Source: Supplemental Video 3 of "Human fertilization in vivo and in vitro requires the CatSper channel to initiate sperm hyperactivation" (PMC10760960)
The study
The authors screened men undergoing a fertility workup for defects in CatSper, a sperm-specific calcium channel that progesterone activates, and compared the swimming and flagellar beat of sperm from donors with those of sperm from men lacking the CATSPER2 gene.

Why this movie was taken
It shows the control condition, capacitated sperm from a donor with normal CatSper function. Their heads are tethered to the chamber surface. The buffer contains caged (inactive) progesterone, 2 µM in the methods, released during the recording by UV light (365 nm, 2 s in the methods). Single view, dark-field microscopy, 20× objective: no fluorescent marker; bright means scattered light. The last frame has a yellow border and the label "+Progesterone", taken to mark the period after release. The methods give 135 frames per second, 15 s before and after release; the playback speed and exact time span of this file are not stated, and there is no clock or scale bar in the two frames seen.

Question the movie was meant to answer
Does releasing progesterone alter the flagellar beat and movement of control human sperm, and if so, how?

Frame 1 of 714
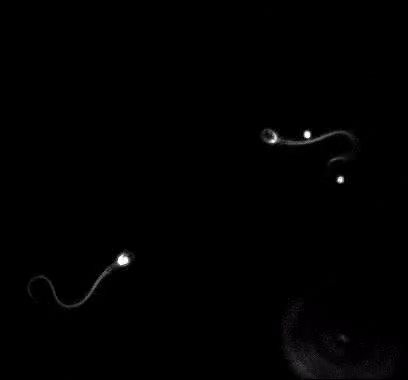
Two capacitated human sperm are anchored by their heads, so each flagellum's work goes into bending and turning the cell rather than carrying it away. In such cells, dynein motors slide the microtubule doublets of the axoneme, and alternating activity on its opposite sides sends bends from the midpiece toward the tip. ATP comes from midpiece mitochondria and from glycolysis along the principal piece, whose membrane also carries CatSper. Capacitation, with its raised internal pH and cAMP signalling, primes the channel. Progesterone, which cumulus cells release around the egg, opens it further, and the calcium that enters is known to reshape the beat, typically toward deeper, more asymmetric bends.

The progesterone should still be caged here, as no release label is present, so this is the baseline. Both flagella hold successive opposite bends: a nearly straight proximal stretch, then tighter curvature toward the thin distal end, as expected of a travelling wave. The second cell's flagellum fades at its distal bend and reappears, so it probably leaves the focal plane there, consistent with a three-dimensional beat. One head scatters as a compact spot and the other as an oval outline, probably because the flattened heads face differently. One frame cannot give beat frequency, symmetry or rotation; the test is whether these change after uncaging.

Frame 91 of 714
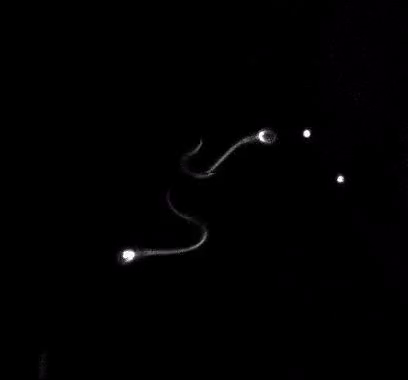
Both sperm pivot about their tethered heads while still at baseline, each turning a little over half a revolution in the opposite sense to the other. The heads stay in place but rotate with their flagella: the upper cell's bright neck-side crescent tracks its tail all the way around, so the whole cell turns rather than the neck simply bending.

A steady turn needs net torque, so the beats are probably already asymmetric. In other tethered human sperm, rotation follows mainly a second-harmonic component that makes the two half-strokes unequal in time, and only weakly the average flagellar curvature [PMC5680276]. The bias cannot depend on CatSper alone, because a CATSPER2-deficient sperm in the companion movie turns about as fast before release. The opposite senses could mean that the cells rest on opposite faces, or that their asymmetries differ in sign; each tail's average curvature is indeed mirror-image. Each head keeps its appearance, giving no sign of rolling.

The neck rocks to and fro with every beat. If bends run from base to tip, a beat lasts about 3.6 frames in the upper cell and 4.6 in the lower. Progesterone's effect must therefore appear as a change in this existing rotation, rhythm or waveform.

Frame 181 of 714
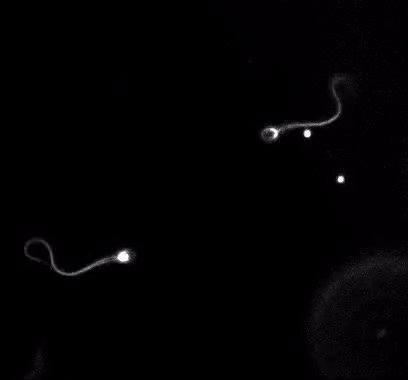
Both sperm keep turning about their tethered heads, each through nearly another half revolution in opposite senses. That persistence suggests each axoneme holds a stable asymmetry, with dynein-driven sliding favouring the same bend direction cycle after cycle, rather than a brief lapse in beating. A fixed shape bias or the geometry of attachment could also contribute.

The turning advances unevenly: the lower cell's proximal tail swings quickly at some moments and barely advances, or slips slightly back, at others. Probably each half-stroke rocks the head one way and then the other, and the unequal remainder adds up to slow rotation.

Bends still alternate along both flagella, and the lower cell's thin distal end now curls almost into a loop. This is probably one phase of the beat, perhaps exaggerated by projection, because its tail was more open shortly before. The step in the upper flagellum stays at one image level as the tail sweeps past, so it is a recording artefact, not a break. With no release label, all this remains baseline.

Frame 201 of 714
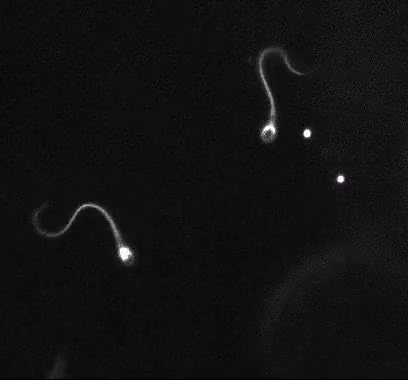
Both sperm keep turning at their baseline pace in their established opposite senses, each gaining roughly a seventh to a fifth of a revolution, so the system is still undisturbed. The bright neck side of each head turns with its tail, and the tethers still act as pivots.

Most of the visible swinging is rocking and not turning. Each neck swings one way and then the other within every beat, by more than the net gain of that beat, so dynein on the two sides nearly cancels and only the remainder turns the cell. In both cells the tail alternates between two opposed postures, the neck bending first to one side and then to the other, as expected when each half-stroke sends out a bend of opposite sign. The distal curl in the lower tail has opened into alternating bends, supporting the earlier reading of a beat phase rather than a lasting coil.

The deep bends at the end resemble earlier ones, so they cannot be credited to calcium entry. The brief brightening of the field is a flicker that also occurred several times earlier in the baseline, so it does not mark the uncaging pulse.

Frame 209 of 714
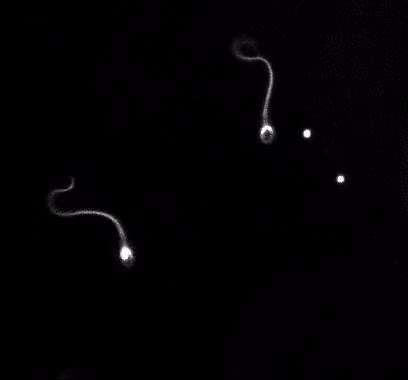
Both axonemes pass through about two beats here, alternating between opposed postures, so dynein-driven sliding is switching sides in sequence along the tail. The flagella are seen only about twice per beat, which makes the waves look slower than they are. Comparing postures one beat apart, the upper cell's main bend lies a little farther out each time, and its distal end rolls into a faint loop; between them the opposite bend leads from the neck. The faintness probably reflects fast motion or a tail leaving the focal plane.

The lower sperm's mid-flagellum flattens while a small reversed hook appears at the tip. Its matching postures seem to creep back toward the neck, as a base-to-tip wave does when each beat lasts slightly longer than the gap between the compared views.

The necks rock on intact tethers, and net turning is too small over so few beats to judge. Both rhythm and turning are those of the baseline, and no label marks release.

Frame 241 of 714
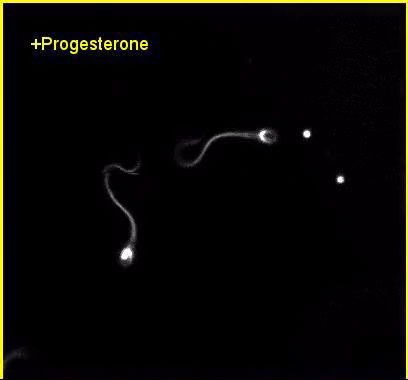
The release period is now marked, so free progesterone should be starting to drive calcium in through CatSper on the principal piece, but neither axoneme yet beats clearly differently. How progesterone opens the channel is debated: the hydrolase ABHD2 was proposed to remove the inhibitory lipid 2-AG, but blocking its activity leaves the calcium rise and the motility response intact [PMC13429874]. No label precedes the final moment, so nearly all this motion is baseline.

The upper sperm turns roughly a fifth of a revolution in its established sense, at an even pace once the rocking of each beat is averaged out. The lower gains only about a tenth, slightly slower than before. In both, opposed postures still alternate at almost the same rhythm as earlier, with a deep bend leading from the neck first to one side and then to the other.

The lower cell's tip looks forked only at the recording fault's fixed level, so this is not axonemal splitting. Both cells' postures carry smoothly across the label; the coming beats are the test.

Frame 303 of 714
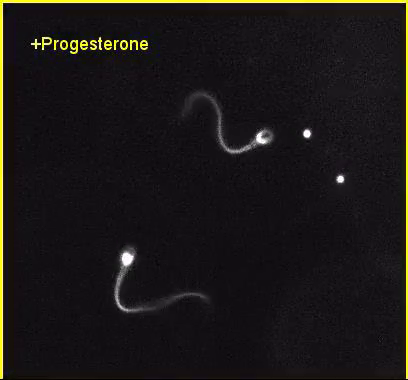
The upper sperm responds almost as soon as release is marked, its turning rising from about 0.6 to 1.5 revolutions per 90 frames within some 15 frames, only a few beats. It completes about a full revolution in its established sense. The lower cell answers later: it holds its baseline pace until roughly frame 265, then quickens, and covers just under half a revolution. Both heads stay tethered, so a lost attachment is an unlikely cause.

The beat slows as the turning speeds up. A beat lengthens from about 3.6 to 4.4 frames in the upper sperm and from about 4.4 to 5.2 in the lower, assuming bends run from base to tip. The cells therefore turn farther with each beat, because the two half-strokes have become less equal and not because the motor runs faster. In other tethered human sperm, uncaged progesterone likewise slows the beat and enhances rotation [PMC5680276].

The favoured-side bends now fold more sharply, mirror-image in the two cells, while the opposing bends barely change. Calcium entering through CatSper probably acts on axonemal dynein control, and different channel activity or coupling could explain the lag between cells.

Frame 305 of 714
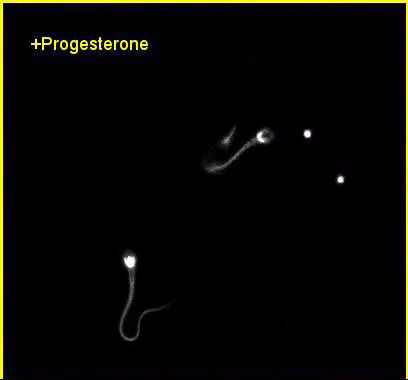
Both flagella pass bends from base toward tip, so dynein activity still switches sides in order along the axoneme after marked release. The lower sperm's main bend sits farther from the head and has tightened into a U, while its proximal tail now curves slightly the other way, as expected when the next opposing bend begins. The upper sperm shows the same sequence, and its distal tail folds back toward the head; the faint stretch between probably left focus or moved quickly.

At the slowed rhythm this single step covers a bit more than a third of a beat, enough to carry a bend from near the neck to about mid-tail. The tight fold fits the sharper favoured-side bending that follows release, as expected from calcium entry through CatSper, though one posture proves little. The small turns of the heads are half-stroke rocking on intact tethers, and add nothing to the case for faster turning.

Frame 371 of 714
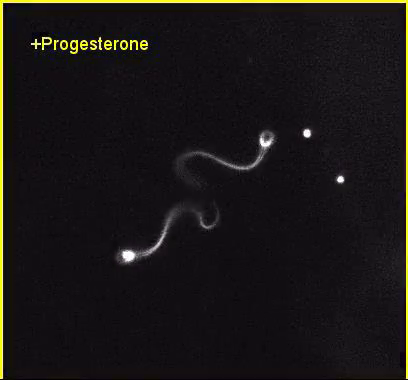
The faster turning has now lasted through a second stretch after marked release, which strengthens the case for a progesterone response. The upper sperm completes slightly more than one revolution and the lower about three quarters, in their established opposite senses. With the rocking of each beat averaged out, the upper turns nearly three times as fast as at baseline and the lower about twice, and no baseline stretch reached either pace.

The beat stays slow, at about 4.6 frames in the upper sperm and 5.8 in the lower, so each beat turns the cell much farther than before. The leading bend still changes sides with every beat. The asymmetry lies in depth: favoured-side bends fold into tight hairpins near the head or close into loops, while opposing bends stay as shallow as at baseline, and the tail's average curvature is about double. Probably calcium entering through CatSper biases dynein-driven sliding toward one half-stroke, raising the net torque on the tethered head.

Sharp folds in the lower tail now often scatter intensely, which was rare before release, so the bend probably also tilts out of the focal plane. A looser tether is a poor explanation, because both cells changed and their beats slowed together.

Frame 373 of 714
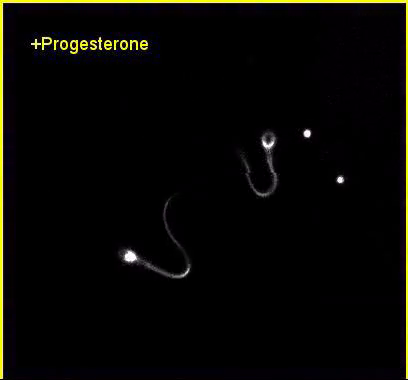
Both axonemes seem to drive their main bend outward while deepening it, as dynein sliding on the favoured side bends the tail faster than the opposite side can undo it. In the upper sperm, a moderate bend near the neck becomes a U of roughly half a turn about mid-tail, and the opposing distal bend is no longer seen, having probably run off the tip or out of focus. In the lower sperm, the first bend also sharpens farther from the head, while the opposing bend shifts toward the tip as a shallower curve.

The main bends keep their mirror-image senses, supporting an unequal beat after calcium entry through CatSper, although baseline beats also reached deep bends. Both proximal tails swing slightly in opposite directions, too little to separate rotation from rocking.

This one step spans roughly a third of a beat in the lower sperm and somewhat more in the upper, so the outward shift of each bend is what a base-to-tip wave at the slowed rhythm would give.

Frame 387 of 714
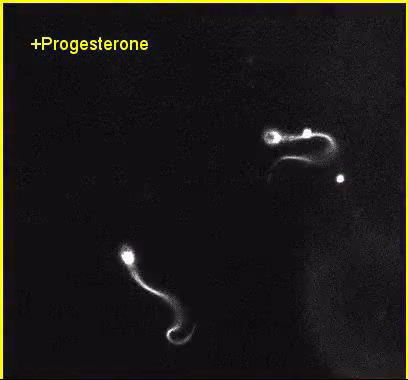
Both axonemes keep turning their tethered cells in the established opposite senses. The upper sperm turns about a quarter revolution, at its recent faster pace. The lower turns less overall: its proximal tail rocks back and forth, swings sharply, then partly rebounds. This supports the idea that net turning is what remains after two unequal half-strokes.

Each flagellum runs through two to three beats here, and the asymmetry shows within them. The lower flagellum returns to nearly the same shape, a reversed proximal curve followed by a distal U, and folds repeatedly into a hairpin on its favoured side. It ends with a new favoured-side bend near the head, a shallower opposing bend, and a tight favoured-side hook at the tip. The upper flagellum forms opposing bends too, but then folds into a favoured-side U. Dynein activity therefore still switches sides, but unequally, as calcium entry through CatSper could cause; baseline asymmetry prevents attributing it all to progesterone.

The spot on the upper tail is a stationary particle, not a midpiece swelling.

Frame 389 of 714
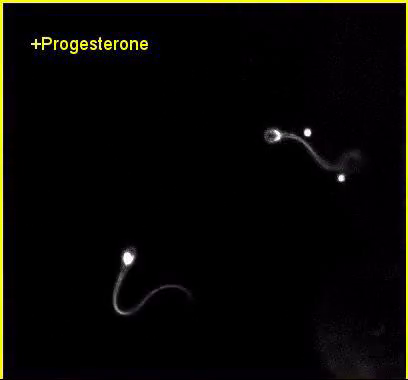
Both axonemes continue to send unequal bends toward the tip under released progesterone. In the lower sperm, the favoured-side bend near the neck moves outward and deepens into a broad U, the shallower opposing bend shifts from mid-tail to near the tip, and the distal hook disappears, probably having run off the end. The proximal tail swings to the other side of the neck as this U deepens, a likely recoil against the tether.

The upper sperm appears half a cycle or so further on: its deep U has opened, a new favoured-side bend forms near the neck, and an opposing bend occupies mid-tail. Dynein activity therefore still alternates, so any calcium entering through CatSper has biased the beat without locking the tail in one curve.

The step covers roughly a third of a beat in the lower sperm and two fifths in the upper, matching these shifts; it is too short to measure net turning.

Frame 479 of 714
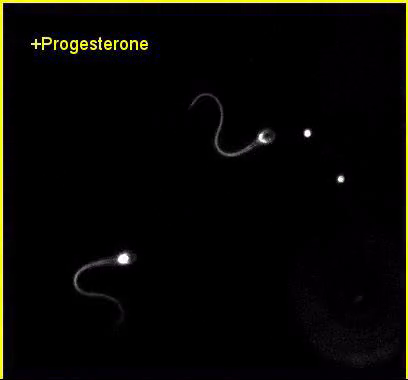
Both sperm hold their faster turning through a third long stretch after marked release, now the strongest sign that progesterone has changed motility. The upper turns about one and a half revolutions and the lower slightly more than one, in their established opposite senses. Baseline stretches of equal length brought only about half a revolution, so turning is at least doubled and shows no decline yet. Heads turn with their tails around the same points, so the tethers hold.

The rhythm is steady and slow, with a beat every 4.7 frames in the upper sperm and 5.7 in the lower, a fifth to a quarter slower than before release. The leading bend still swaps sides each beat, lying on the favoured side in only about six postures of ten. What differs is depth: the lower tail folds again and again into a tight favoured-side hairpin, and the upper closes into loops, while opposing bends remain shallow. Dynein activity probably alternates with a sustained bias, as prolonged calcium entry through CatSper could produce.

The upper cell returns to near-identical postures a revolution apart, suggesting a regular beat rather than erratic thrashing. The momentary gap in its tail is the recording fault.

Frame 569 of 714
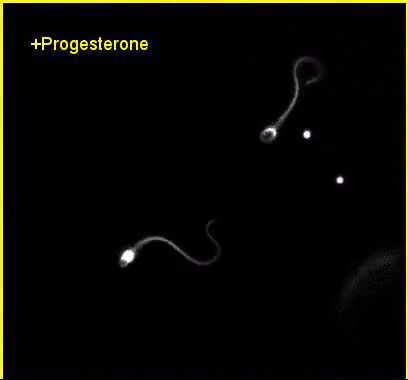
The lower sperm rolls over on its tether and reverses its turning, so both cells now pivot in the same sense. It first turns rather more than a quarter revolution in its old direction. Around frames 507–517 its flagellum folds tightly, then shows as a nearly straight stretch with intense scatter at its far end, and its head narrows to a bright spindle almost twice as long as wide before broadening again. Both are what a flat head and a beat plane look like when seen edge-on. The head afterwards has a sharper outline with a distinct dark front, as if its other face or a different tilt were now presented.

Within a beat or two the cell turns the other way, by most of a revolution, and its average curvature is inverted. A mirror-image beat seen from the other face explains both, so the axonemal asymmetry was probably preserved and not swapped. The tether must allow this turn about the long axis, since the head stays at the same point.

The upper sperm completes about one and a half revolutions in its established sense. From about frame 515 its beat slows further, to roughly 5.9 frames, its neck rocks more widely, and its leading bend favours one side more often. Sustained CatSper calcium entry fits this, but the lower cell shows that turning sense alone does not report calcium.

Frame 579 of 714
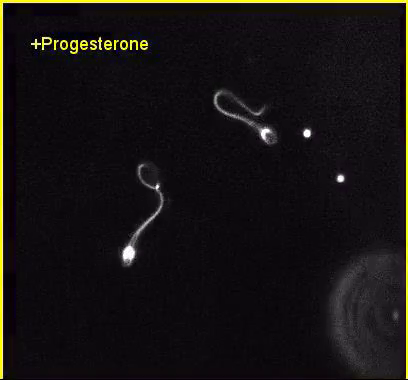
The lower sperm now turns the same way as the upper and folds toward the same side, which supports its reversal and the idea that its asymmetry was mirrored when the cell rolled over. Its head rocks back and forth but gains only a small net turn. Its tail folds into a hairpin, gives way to an opposing bend, then folds to the same side again, so it probably completes at least one unequal beat.

Intense points move along that tail, with a faint stretch beyond one fold. Probably parts of the flagellum run steeply through the focal plane there, stacking their scatter. Such out-of-plane bending could help roll a loosely held cell, though no roll is seen.

The upper sperm swings by about a third of a revolution in its established sense, partly rebounding at the end. Favoured-side U bends recur while opposing bends pass. Both cells fit a sustained dynein bias from CatSper calcium entry, but this short stretch shows no further response.

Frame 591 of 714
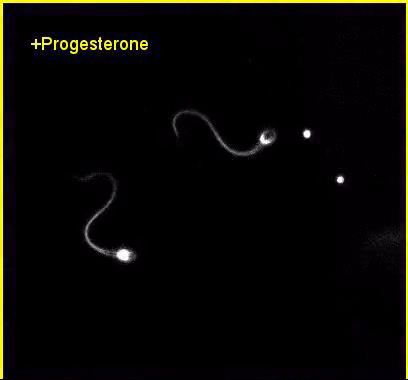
The lower sperm makes clear headway in its new turning sense, strengthening the case that its asymmetry is now mirrored relative to before. Its head and proximal tail rock, yet end about a quarter revolution on, in the same direction as the upper cell, which gains somewhat less. This matches the faster progesterone-period pace, though rocking makes so short a stretch unreliable.

The deepest bend of each beat folds to the same side in both cells, followed by an opposing bend toward the tip. Each cell completes about two beats, and the lower flagellum returns to similar curves roughly every six frames while its head advances. Each unequal beat probably acts like a ratchet, with calcium entering through CatSper sustaining the dynein bias.

At one fold the lower tail scatters intensely, disappears, and reappears farther along, which supports steep bending out of the focal plane; no new roll occurs.

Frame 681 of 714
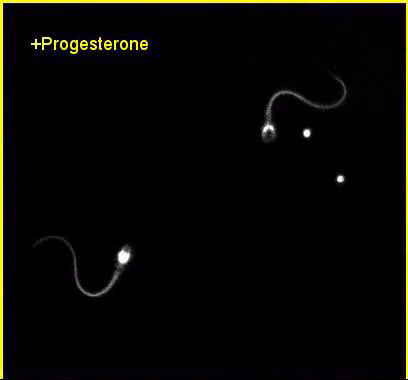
Both sperm keep up the faster progesterone-period turning through a fourth long stretch, so the response shows no fading this late in the recording. The upper turns roughly one and two-thirds revolutions in its established sense. The lower turns about one and a fifth in its new sense, the same pace as before it rolled over. Similar turning with opposite sign fits one preserved axonemal asymmetry seen from the cell's other face better than a beat that weakened and changed sides.

The beat also stays slow and regular, at nearly 6 frames per beat in the upper sperm and about 5.6 in the lower. The leading bend lies on the favoured side in roughly three postures of four in the upper cell and two of three in the lower. When the opposing bend leads, the head rocks back, but averaged over whole beats the lower cell never stalls. The turn is thus built from many small, equal gains.

The lower tail still scatters intensely at folds and vanishes beyond them, so three-dimensional bending continues. Sustained CatSper calcium entry probably maintains the dynein bias, but calcium is not measured here.

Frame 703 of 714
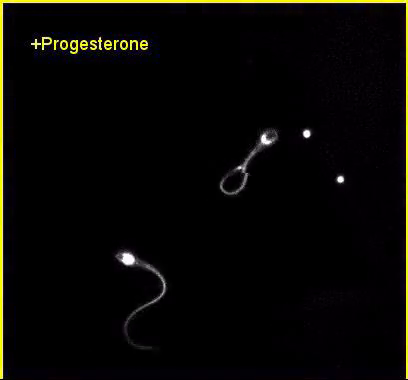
Both sperm keep their unequal beat and faster turning almost to the end of the recording, so the progesterone response persists in these cells. The upper turns somewhat over a third of a revolution and the lower about a quarter, in the same sense, close to the pace of the last long stretch. The lower first swings back, then regains that ground and moves on, as expected if a stronger favoured half-stroke outweighs the return one.

Each flagellum completes about four beats. The lower returns to a sharp hairpin about once per beat, separated by postures with opposing bends, so dynein switching still cycles. Scatter intensifies at the folds and vanishes beyond them, again suggesting out-of-plane bending. The upper tail repeatedly closes into a large loop, deeper than most baseline bends but partly projection. Sustained calcium entry through CatSper remains the probable cause. UV light alone is an unlikely one, since a CATSPER2-deficient sperm taken through the same release keeps its pace and rhythm.

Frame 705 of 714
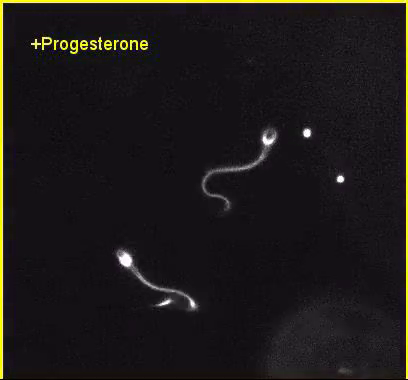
Both axonemes keep alternating their dynein-driven bends this late after release, so the unequal beat still cycles. In the lower sperm, the large bend that had led from the neck now appears near the distal end, tightened into a hairpin. A shallow opposing bend has replaced it near the neck, as expected if the wave ran outward and the next half-stroke began. Scatter again intensifies at the fold, vanishes, and returns on a short stretch pointing back toward the head, so that part of the tail probably dips steeply through focus.

The upper flagellum's closed loop has opened into a series of opposing bends, so the loop was a beat phase, exaggerated by projection, rather than a lasting coil.

The two necks swing slightly in opposite directions although the cells share a net turning sense, so at least one swing is half-stroke rocking. The step covers only about a third of a beat in each cell, so it adds no new evidence about progesterone.

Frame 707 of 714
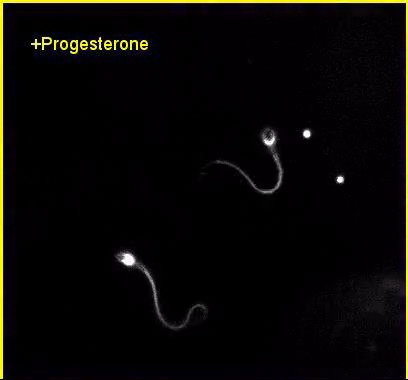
Both axonemes advance their travelling wave by about a third of a cycle, so dynein activity is still switching sides from base to tip late after release. In the upper sperm, the shallow favoured-side bend near the neck moves outward and deepens into a U, while the opposing mid-tail bend shifts toward the tip.

The lower sperm starts a new favoured-side bend at the neck. Its shallow opposing bend has travelled outward and deepened, and the old hairpin persists only as a small hook near the tip. The whole tail is now visible, so the earlier gap was a stretch out of focus.

That opposing bend is itself deep, so the asymmetry is a bias between half-strokes and not a lack of the return one. Both necks swing the same way, probably rocking against the tethers, and too little to measure net turning, so this adds little about progesterone.

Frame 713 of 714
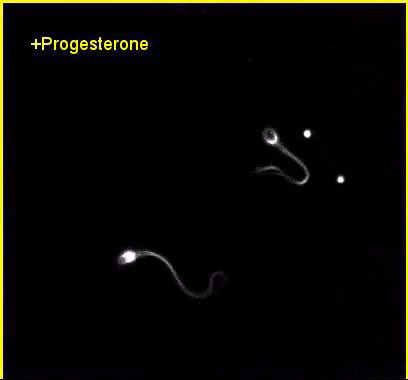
Both sperm end the movie still turning on their tethers, and comparing matched beat phases separates the turning from rocking. The lower flagellum starts with a favoured-side bend near the neck, an opposing U and a tip hook. It passes through a favoured arc and then an opposing lead with an intensely scattering distal fold, and returns to nearly its starting shape. Head and tail are then turned about a tenth of a revolution, so one unequal beat left that net gain. The upper cell does much the same: an opposing bend briefly leads, then the favoured U reforms, tighter and similarly advanced.

Dynein activity therefore still alternates with a bias. Across the movie, these control cells turn roughly two to three times faster after marked release, without fading, while each beat lasts about a quarter longer in the lower cell and, by the end, over half longer in the upper. Net turn per beat rises about threefold in the lower and more than fourfold in the upper. Calcium entering through CatSper probably strengthens an existing asymmetry. A CATSPER2-deficient sperm given the same release keeps its turning and rhythm unchanged, which argues against UV light or illumination as the cause; it is a single cell, and seconds cannot be assigned to these frames.

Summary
In each tethered sperm, dynein-driven sliding sends alternating bends down the axoneme, and any inequality between half-strokes turns the cell about its head. At baseline (frames 1–239), both cells turned steadily in opposite senses, by 0.56 (upper) and 0.52 (lower) revolution per 90 frames. The release label appears at frame 241. The upper cell's turning rose within about 15 frames, and from frame 303 ran at about 1.5–1.6 revolutions per 90 frames. The lower quickened from about frame 265 and settled near 1.1–1.2. The beat slowed in both: from about 3.6 frames to 4.7 and finally 5.9 in the upper, and from about 4.5 to 5.7 in the lower, if bends run from base to tip. The leading bend still changed sides each beat, but favoured-side bends became sharper, and average curvature about doubled in the upper cell and rose by roughly half in the lower. Around frames 507–517 the lower cell rolled over, showing head and beat plane edge-on, and then turned the other way with its curvature inverted. Faster turning lasted to frame 713. Calcium entry through CatSper, biasing dynein control, is the probable cause; calcium was not imaged. Frame numbers serve as times because playback speed is unstated.

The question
Yes: after release, both control sperm turned two to three times faster on their tethers, with a slower, more unequal beat. The clearest comparison is frames 1–239 with 303–505 and 591–713. The upper cell changed within a few beats of the label, the lower some five beats later. The companion movie of a CATSPER2-deficient sperm shows no such change: it turns at about 0.64 revolution per 90 frames before and after, with a steady beat of about 4 frames. The response therefore probably needs CatSper, and neither UV light nor illumination explains it. In other tethered human sperm, uncaged progesterone also slowed the beat and enhanced rotation [PMC5680276]. Limits remain: two control cells and one deficient cell, beats sampled only two or three times each, no time scale in seconds, and no view of free swimming.

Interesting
1. The lower sperm rolled over on its tether (frames 507–517), then turned the other way at the same pace with its bends inverted. This suggests that its asymmetry was preserved and seen from the other face. I am fairly sure of the roll and less sure of its cause. Three-dimensional imaging with a marker for head face would test whether progesterone makes rolling more likely.

2. Both sperm turned before release (frames 1–239), and the CATSPER2-deficient sperm turned just as fast. Baseline asymmetry therefore does not require CatSper; axonemal structure or tether geometry could set it. I am sure of the turning, unsure of its cause. Comparing many deficient and control cells, before and after calcium removal, would separate these.

3. Tail folds scattered intensely after release in the lower sperm (about 30–40% of images, against 2% before), less often in the upper, and almost never in the CATSPER2-deficient cell. Sharper bending that tilts out of the focal plane is the likely reason, and might help a cell roll or leave a surface. I am fairly sure of the change, less sure of the geometry. Multifocal or holographic tracking before and after uncaging would test it.

